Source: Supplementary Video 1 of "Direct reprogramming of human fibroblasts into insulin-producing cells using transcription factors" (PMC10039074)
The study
The authors use adenoviruses to introduce five developmental transcription factors (Neurog3, Pdx1 and MafA together, then Pax4, then Nkx2-2) into human foreskin fibroblasts, and test how far the treated cells ("5TF cells") take on features of pancreatic β cells.

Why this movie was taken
It is part of the functional tests of 5TF cells in flat culture, at about day 10 of the protocol. One isolated cell, labelled "Ißeta like cell" in the frames, is loaded with a calcium indicator dye (green, brighter when cytosolic calcium rises; Fluo-4 in the Methods, "Fluo-2" in the video description). Printed labels give the solution, from glucose 2 mM at the start to glucose 20 mM + KCl 30 mM at the end; KCl is used to depolarise the membrane. Single panel, confocal, 40x oil objective, 37 °C. The Methods give one image every 1.8 s, with 5 min low glucose, 10 min high glucose and 5 min KCl; whether the movie keeps this timing is unsure. No clock or scale bar is visible in the frames seen. Untreated fibroblasts are in a separate video.

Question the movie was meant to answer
Does cytosolic calcium in a 5TF cell change when glucose is raised or when KCl is added, and if so, how?

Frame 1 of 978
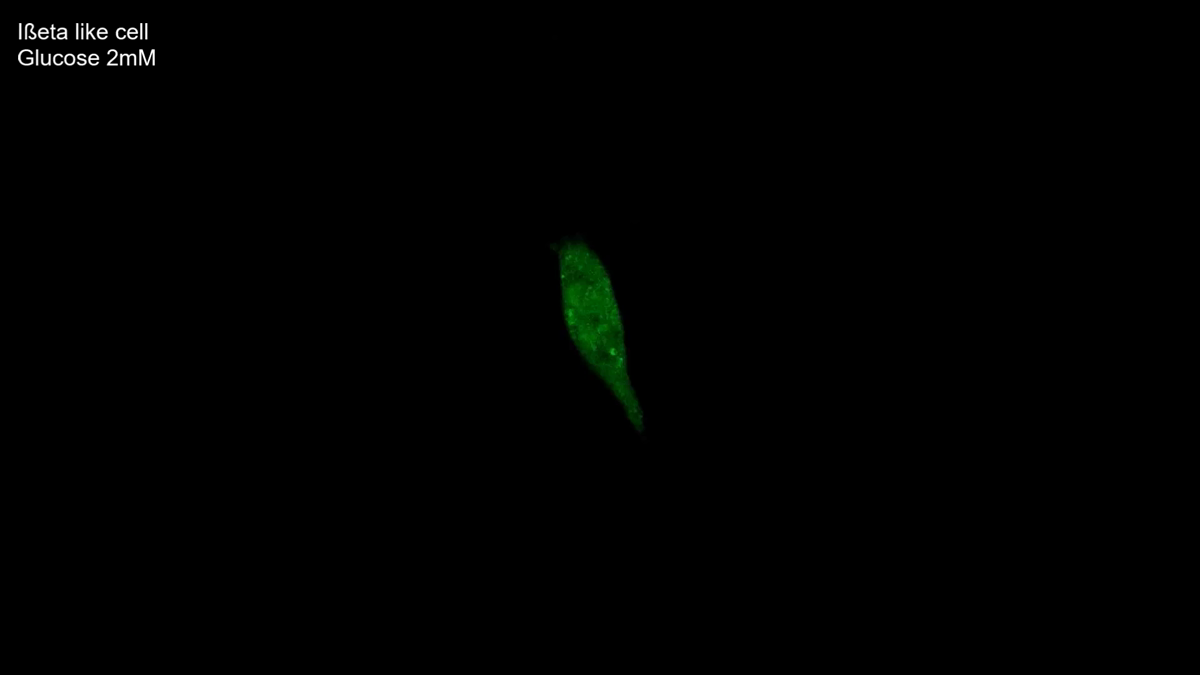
The cell is a human foreskin fibroblast driven by five transcription factors toward a β-cell programme, and here it sits at rest in 2 mM glucose. In a mature β cell, glucose is taken up and phosphorylated by glucokinase, and its metabolism raises ATP relative to ADP. This closes KATP channels, the membrane depolarises, voltage-gated calcium channels open, and the incoming calcium triggers insulin granule release. Raising glucose tests that whole chain. KCl depolarises the membrane directly, so it asks whether voltage-gated calcium entry works even if glucose sensing does not.

At 2 mM glucose a β cell's KATP channels would be largely open and its cytosolic calcium low. This cell fits a resting state: the calcium dye gives a modest, fairly even signal through the cytoplasm, with no region flaring. One frame cannot show whether calcium is steady, and a single-wavelength dye gives no absolute concentration, so this is only the baseline for later comparison. The small bright puncta are probably dye trapped in organelles rather than local calcium release. The cell tapers into a long process, a spindle form reminiscent of its fibroblast origin, and it has no visible neighbours, so any response should not depend on the electrical coupling that synchronises β cells in islets.

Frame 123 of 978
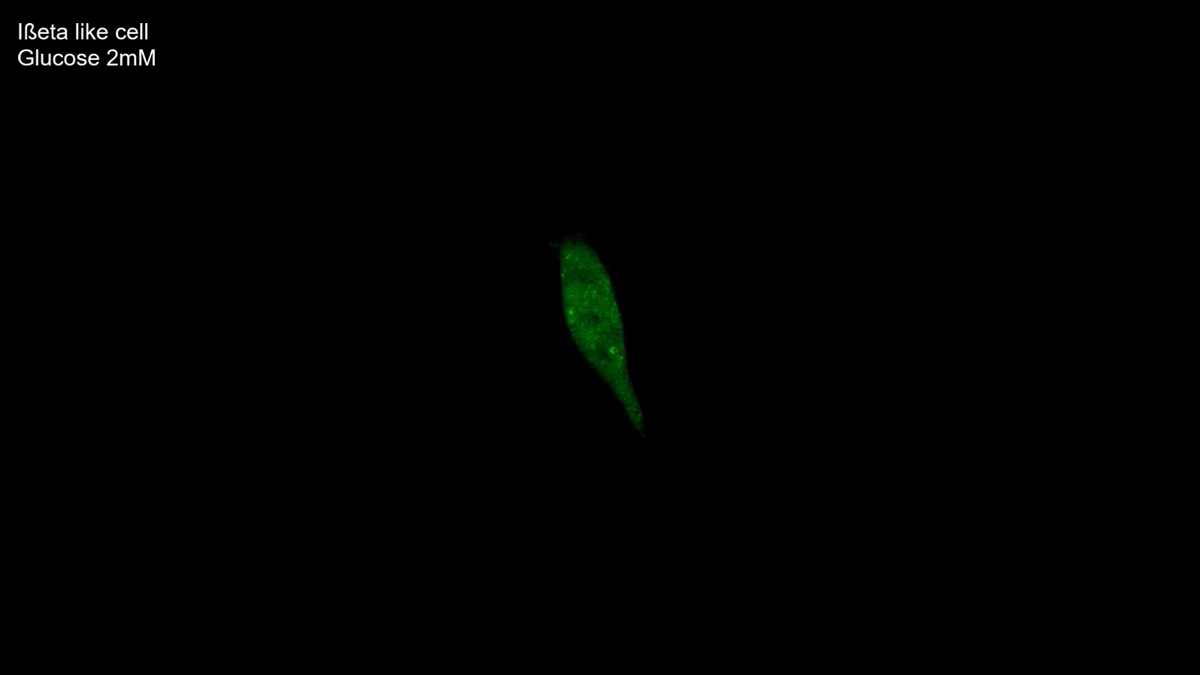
The cell fires one brief calcium transient while still in 2 mM glucose, so its resting state is not silent. Between frames 45 and 47 the dye signal jumps at the base of the process and along the adjoining flank, by up to about 60%. It reaches the blunt end by frame 51, as the process is already fading, and most of the rise is gone by frame 55. The outline and puncta stay sharp, so focus is an unlikely cause. Signal then stays slightly raised until about frame 85 and settles a little below where it began. Near frame 119 the tip of the process brightens alone for a few frames.

A local start that spreads along the cell would fit store release through IP3 receptors recruiting their neighbours, though a short burst of membrane entry is possible. One untreated fibroblast in the companion movie also fires a transient in 2 mM glucose. Spontaneous activity of this kind need not come from glucose sensing, and any later rise has to be judged against it. The brightest puncta stay in place throughout, which supports the earlier reading of dye held in organelles.

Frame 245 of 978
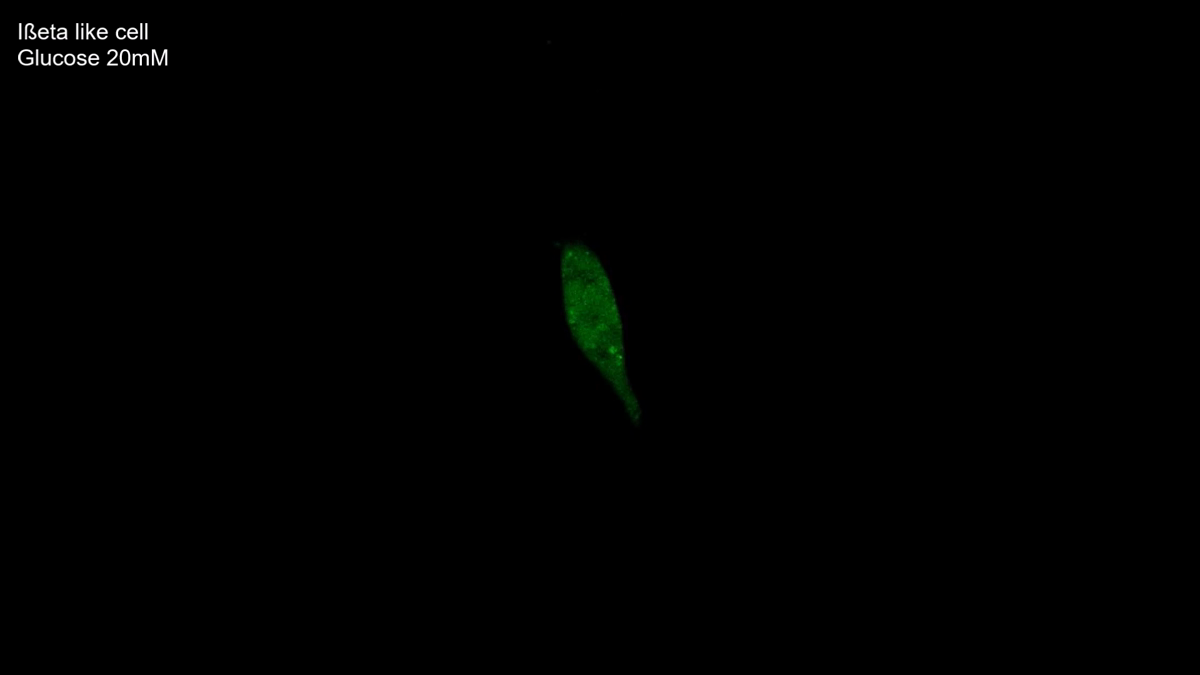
The cell has just been switched to 20 mM glucose, and its cytosolic calcium has not yet responded: the dye signal is at, or slightly below, its late 2 mM level. The label changes only about 4 frames before this one, and the new solution may reach the cell later still. The companion fibroblast movie carries a clock that runs at about 1.2 s per movie frame. At that rate the 2 mM phase here lasts about 4.8 min, close to the planned 5 min, so times from here on use it provisionally.

The body stays quiet through the rest of the 2 mM phase, apart from one flash confined to the outer process around frame 159 that is largely over by the next frames sampled. So small, local calcium events occur without high glucose.

A silent start would not count against β-cell function. In islet β cells, calcium usually rises only after a lag, often about a minute or more, while glucose enters, glucokinase and mitochondria raise ATP, and enough KATP channels close to depolarise the membrane. A cell lacking any part of that chain would look the same now. The process dims slowly and the outline shrinks over this stretch, probably from focus drift, so small changes in brightness should not be read as calcium signals.

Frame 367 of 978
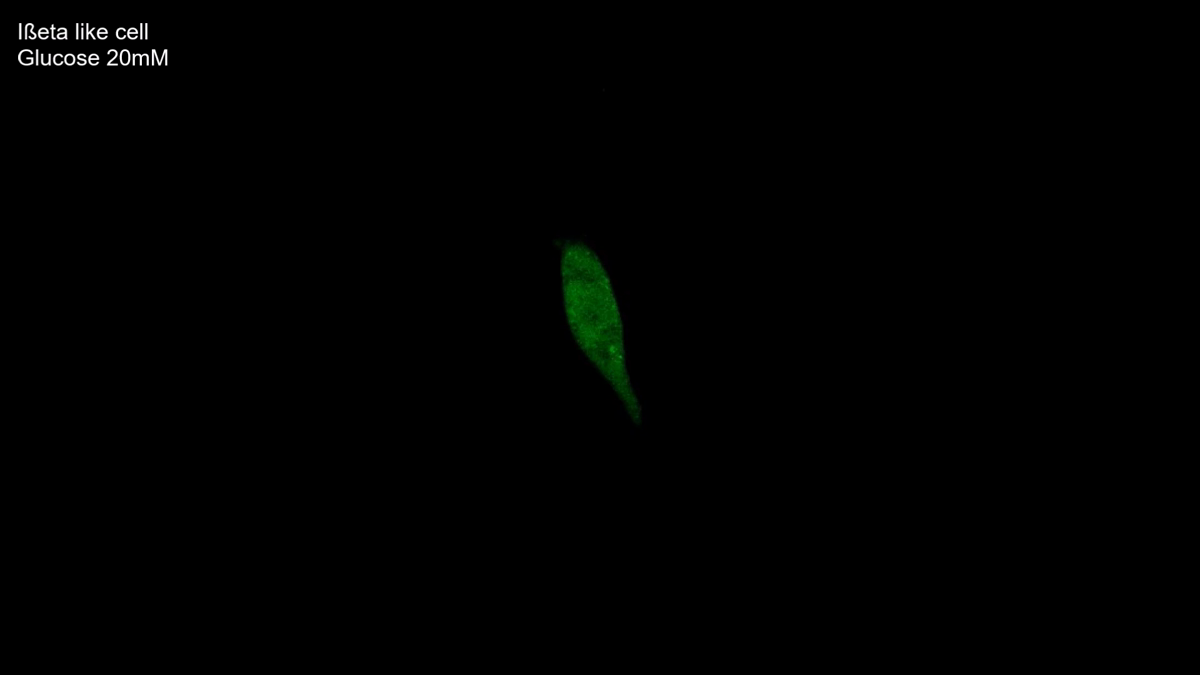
The cell now raises its calcium in 20 mM glucose, but briefly. Dye signal steps up at frame 275 in one patch on one flank of the lower cell body, probably beside the nucleus. It climbs again from about frame 293, spreads through the mid-body, and peaks near 305, when the flank is more than twice its starting level, while the blunt end and the process brighten little or not at all. It falls back by about frame 313. The puncta remain sharp as the patch appears, so focus alone is unlikely to explain it. Smaller local events follow: a flash filling the base of the process at frame 337, gone by 339, and another in the blunt end at 345 that fades over a few frames.

Onset comes about 34 frames after the label changed, roughly 40 s at 1.2 s per frame, which could fit a glucose-driven lag. The cell also fired once in 2 mM glucose, so one event cannot prove cause. Voltage-gated entry would tend to raise calcium along much of the membrane, so the local starts may reflect release from the endoplasmic reticulum, perhaps through IP3 receptors, and the separate flashes suggest that more than one region can fire alone. Pumps then probably cleared the calcium. In islet β cells high glucose usually gives sustained or repeated rises; only one broad rise is seen here so far.

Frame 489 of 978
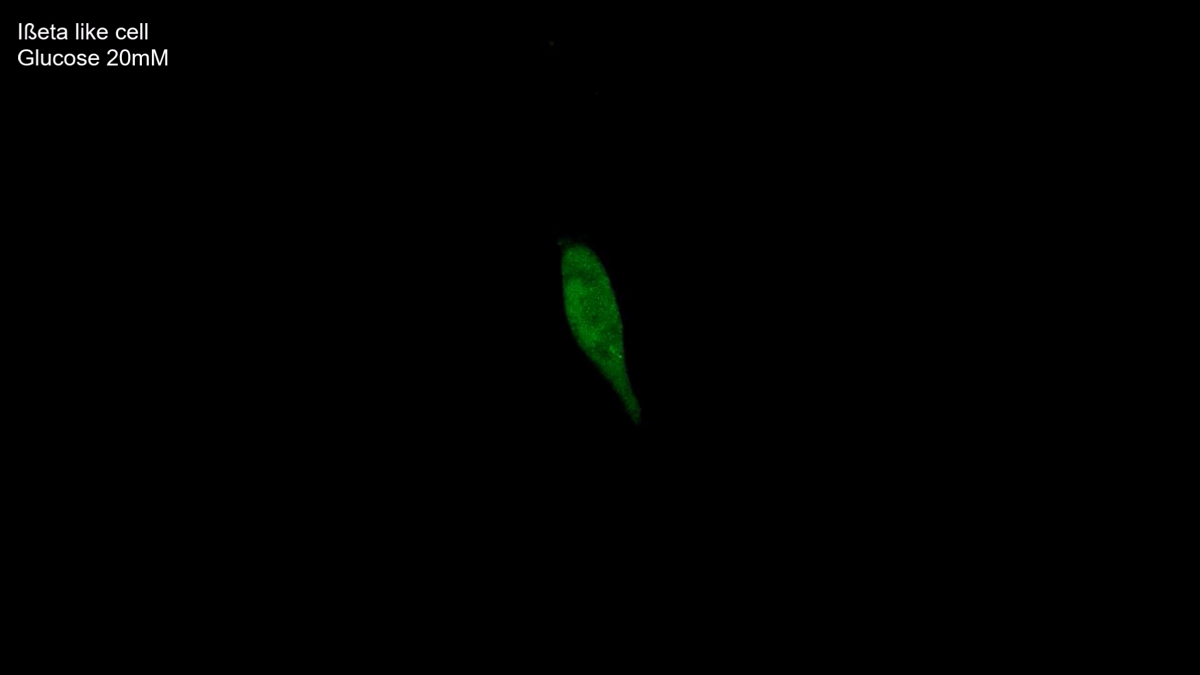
The cell raises its calcium again in 20 mM glucose, so the earlier rise was not a one-off. After a quiet stretch, a small rise on the same flank at frames 429-433 mostly subsides. A larger one then starts at 443, brightens the opposite flank too, and stays up as a crescent around the probable nucleus and across the mid-body until about frame 467. It fades mainly over the next dozen frames, leaving the crescent slightly bright. The blunt end brightens less and the process hardly at all. This rise is flatter and more prolonged at its top than the first, perhaps because entry or release continued while pumps cleared calcium.

Repetition on the same flank makes a favoured source, such as perinuclear endoplasmic reticulum, plausible, though locally thicker or more dye-rich cytoplasm could also make a cell-wide rise look local. At 1.2 s per frame the two main rises are almost three minutes apart, within the range of slow β-cell oscillations. Fibroblasts can also oscillate through IP3-driven release, and this cell fired once in low glucose, so two events suggest but do not prove glucose sensing.

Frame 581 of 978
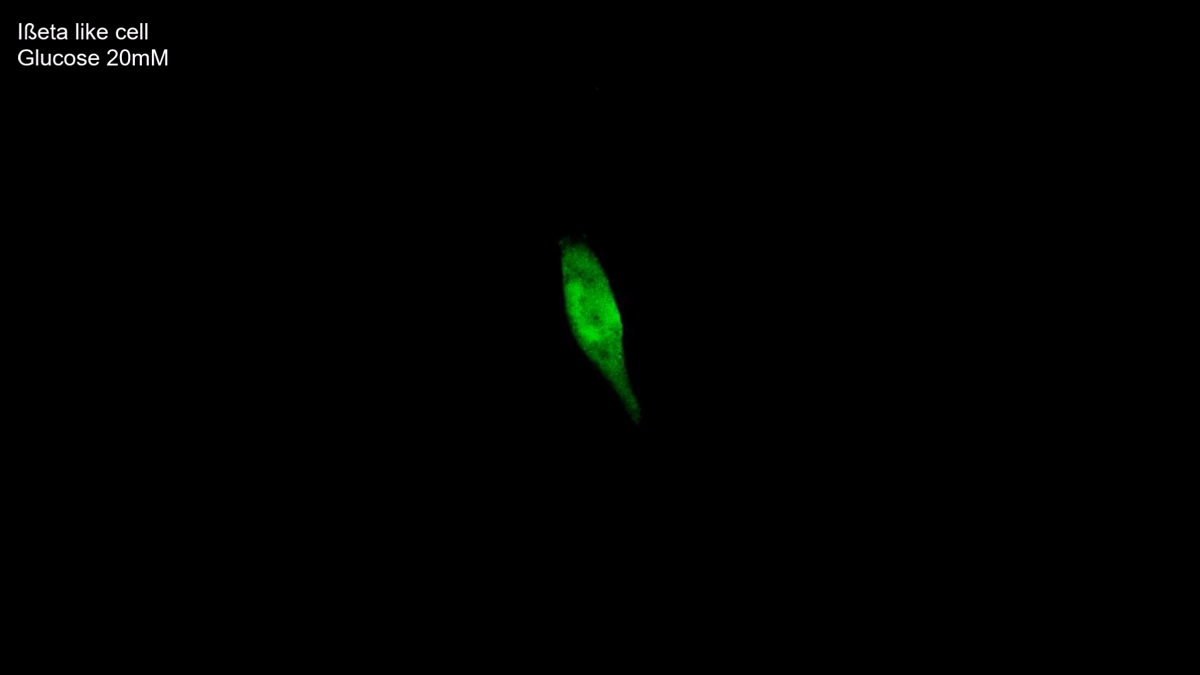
The cell enters a third broad calcium rise in 20 mM glucose. Its start is hard to date. Around frames 527-531 the outline narrows, the process dims by more than half and the mid-body brightens while the whole-cell signal barely changes, which is what a focus shift would do. Within that altered view the flank does brighten further to about frame 550, then eases slightly. By about 575 the outline and process have largely returned, yet the body remains brighter than before, so some calcium elevation is probably real. The clear rise comes between frames 577 and 581: the opposite flank brightens first, and within a few seconds both flanks around the probable nucleus are at their highest level so far.

Calcium thus probably stays moderately raised for about half a minute or more before this sharper step, perhaps because entry or repeated store release is outpacing the pumps. A start on the opposite flank weakens the idea of one fixed source, and fits perinuclear endoplasmic reticulum or broader membrane entry. Longer activity in high glucose is more β-cell-like, but store-driven fibroblast oscillations remain possible, and depolarisation has not been tested yet.

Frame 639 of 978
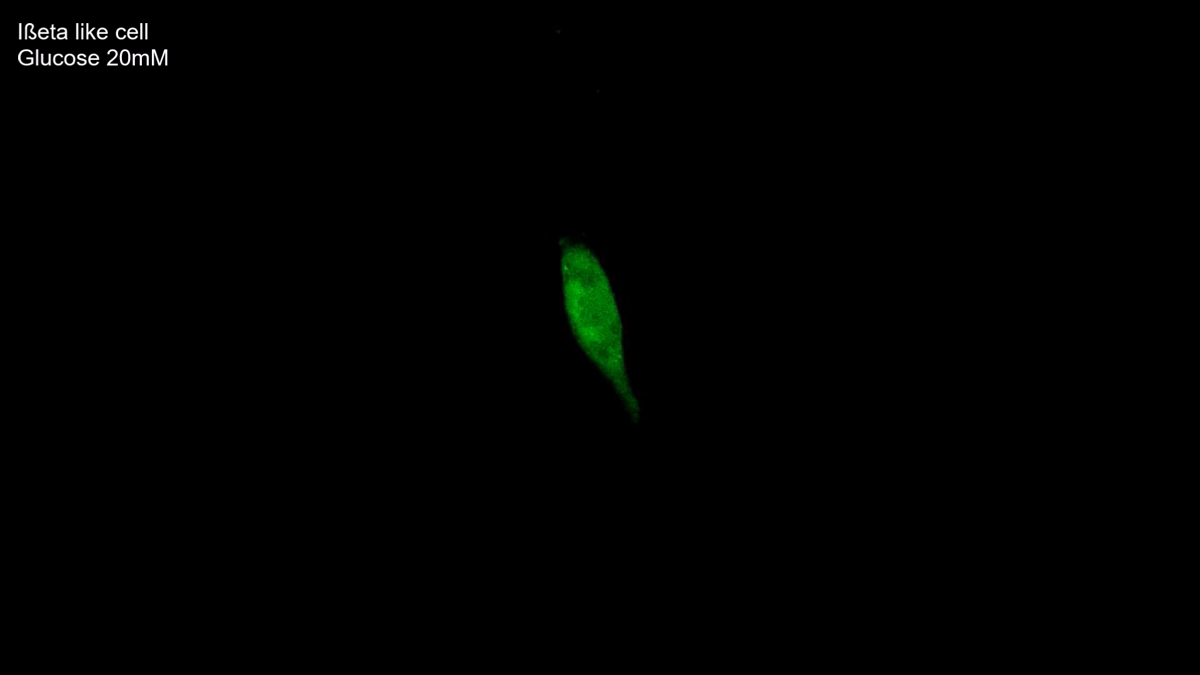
The cell ends its third calcium rise while still in 20 mM glucose, so the fall reflects its own regulation rather than removal of the sugar. Dye signal peaks near frame 591, drops sharply across the mid-body by about frame 601, roughly 12 s at 1.2 s per frame, then only eases with small flicker to frame 639. The outline and process barely change during the drop, which makes focus an unlikely cause.

A fast fall suggests that entry or store release shut off while pumps in the plasma membrane and endoplasmic reticulum kept working. The slower tail may be residual leak, or calcium coming back out of mitochondria. The opposite flank loses its bright signal, while the familiar flank stays modestly brighter, perhaps partly because it is thicker or richer in dye.

The bright phase lasted only about 25 frames, near 30 s, much like the first two rises, but it stood on a raised level that has not fallen back to that of the early glucose phase. Repeated rises and falls resemble slow β-cell oscillations, but cycles of IP3-driven release and refilling would also produce them.

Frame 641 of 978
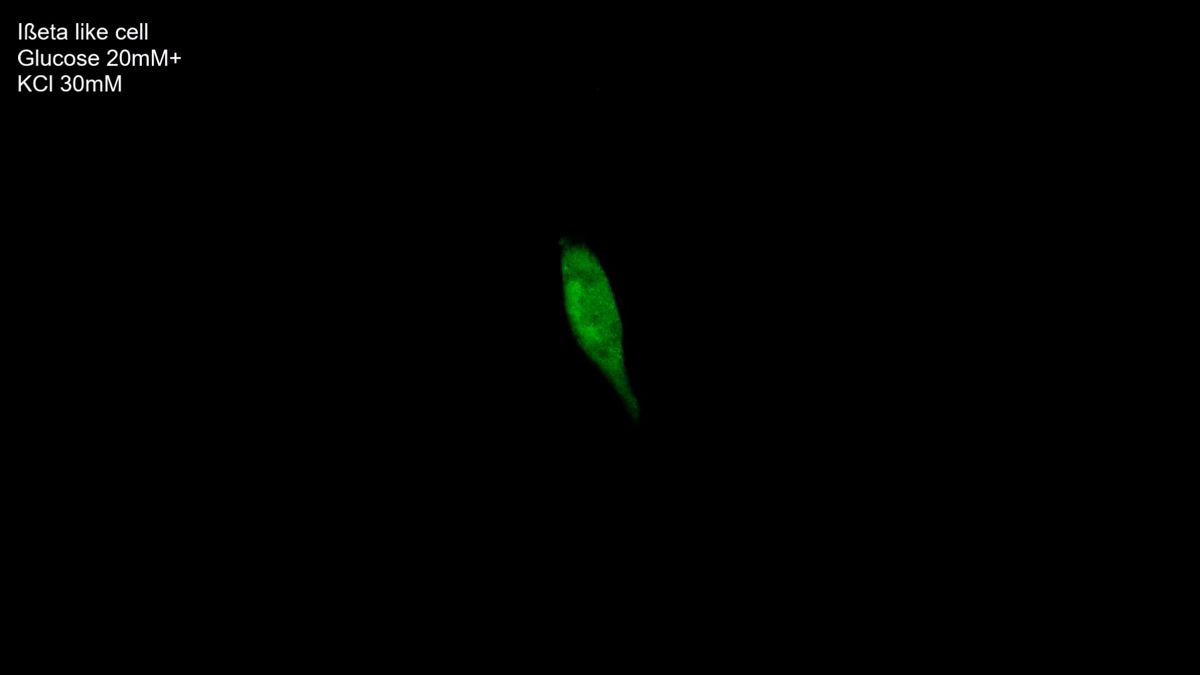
The cell is now labelled as receiving 30 mM KCl on top of 20 mM glucose, but its calcium has not visibly changed: the dye signal keeps its level and pattern in the first frame or two under the new label, with the familiar flank still modestly brighter. At under 3 s, taking 1.2 s per frame, the added potassium may not have reached the cell yet, so this is the baseline for the test rather than a failed response.

Raising external potassium should shift the membrane to roughly −40 mV, whatever the state of the KATP channels. In β cells, voltage-gated calcium channels then open almost at once, so calcium climbs within seconds of the solution arriving, without the metabolic lag of glucose. A prompt rise across the whole cell would suggest such channels. A slow rise starting on one flank could instead be a fourth oscillation, since high glucose is still present.

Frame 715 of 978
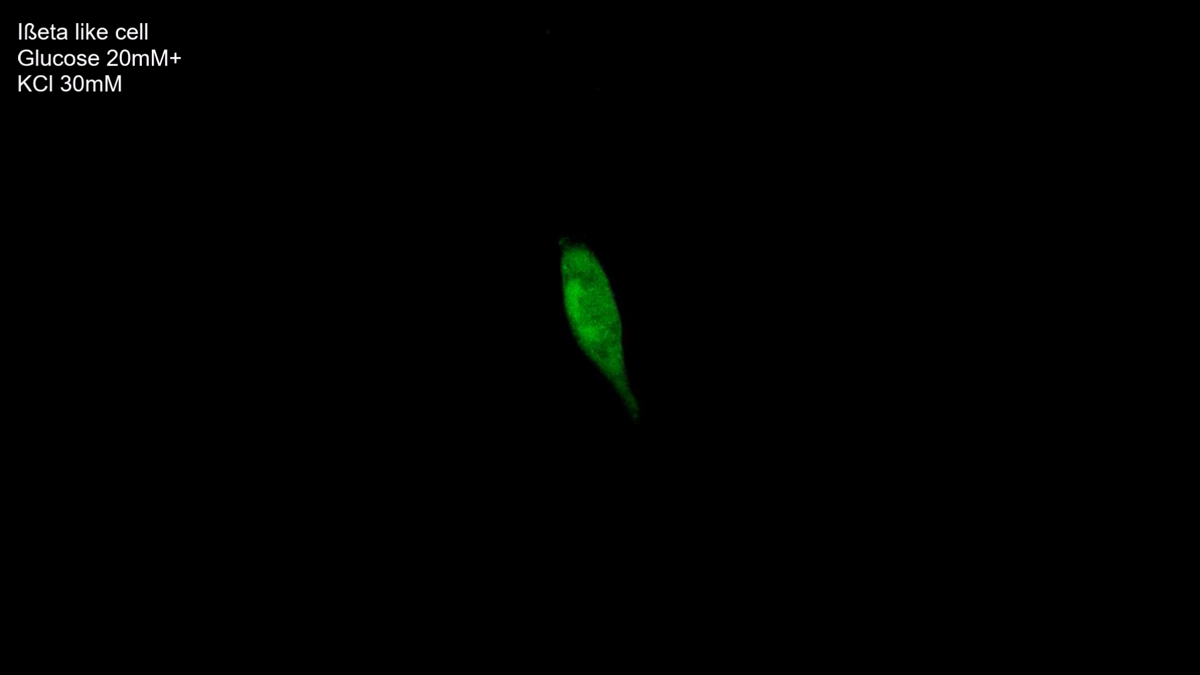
The cell shows no clear calcium response to KCl over this stretch, about 90 s at 1.2 s per frame. Dye signal on the familiar flank dips slightly to about frames 660-680, then returns by frames 695-715 to near its level when the label appeared. The process brightens and the outline widens during the dip, and both reverse as the flank recovers, so a small focus shift could explain the whole change.

A β cell with working voltage-gated calcium channels would usually show a strong rise soon after the potassium arrived. Its absence suggests that this cell has few such channels, that they were inactivated, or that the solution is arriving late. If depolarisation did occur, it would also weaken the electrical pull on calcium, limiting entry through store-operated channels as in other non-excitable cells. The silence makes store release a more plausible source of the glucose-phase rises, without proving it. A late response remains possible, but would be harder to credit to direct depolarisation.

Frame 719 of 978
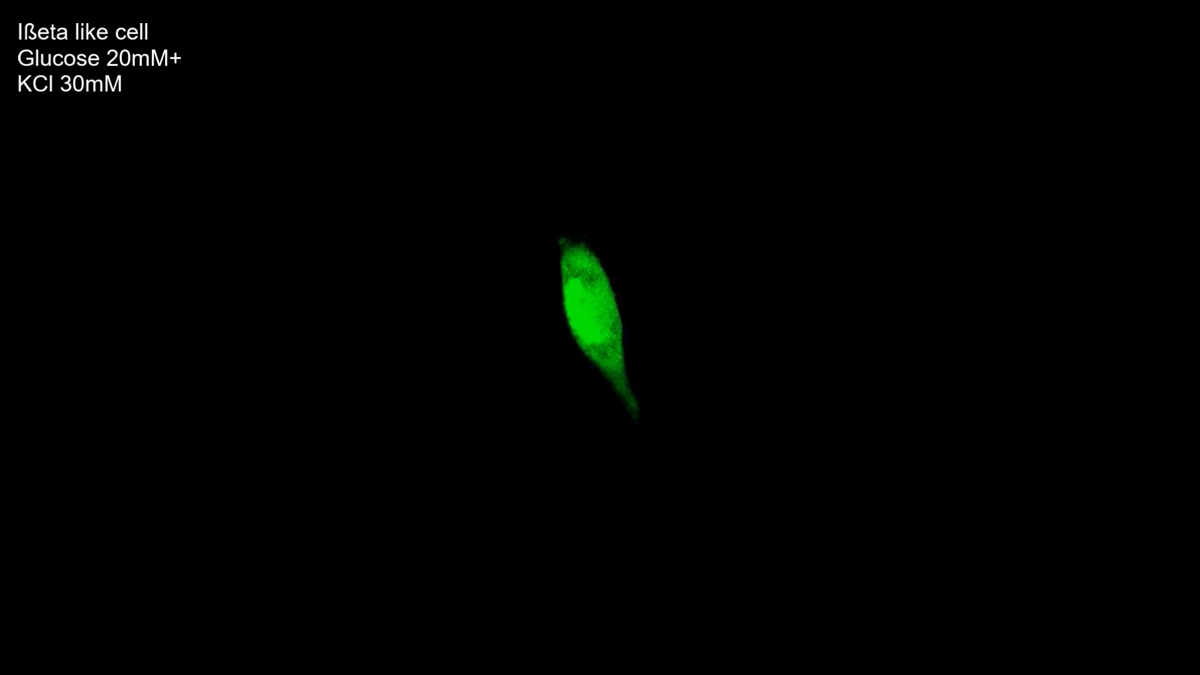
The cell now fires its most abrupt calcium rise so far, in KCl plus high glucose. Between frames 715 and 717, within about 2 to 3 s, dye signal jumps in a crescent on the familiar flank. By frame 719 it fills an oval in the mid-body, and the blunt end and upper process brighten more modestly and slightly later. The outline holds, so focus is an unlikely cause. The oval looks saturated, hiding the true peak.

So the silence noted at frame 715 was a delay, not an absent response, and no longer argues against voltage-gated entry. Late-arriving potassium could open such channels this fast. However, the lag of about 90 s since the label and the local start also fit regenerative store release, or a fourth glucose-phase oscillation.

The sharp-edged oval, with a dark spot like a nucleolus, may be the nucleus itself: calcium passes through nuclear pores, and these dyes often glow brighter there. That would make the "flank" a poor guide to the calcium source.

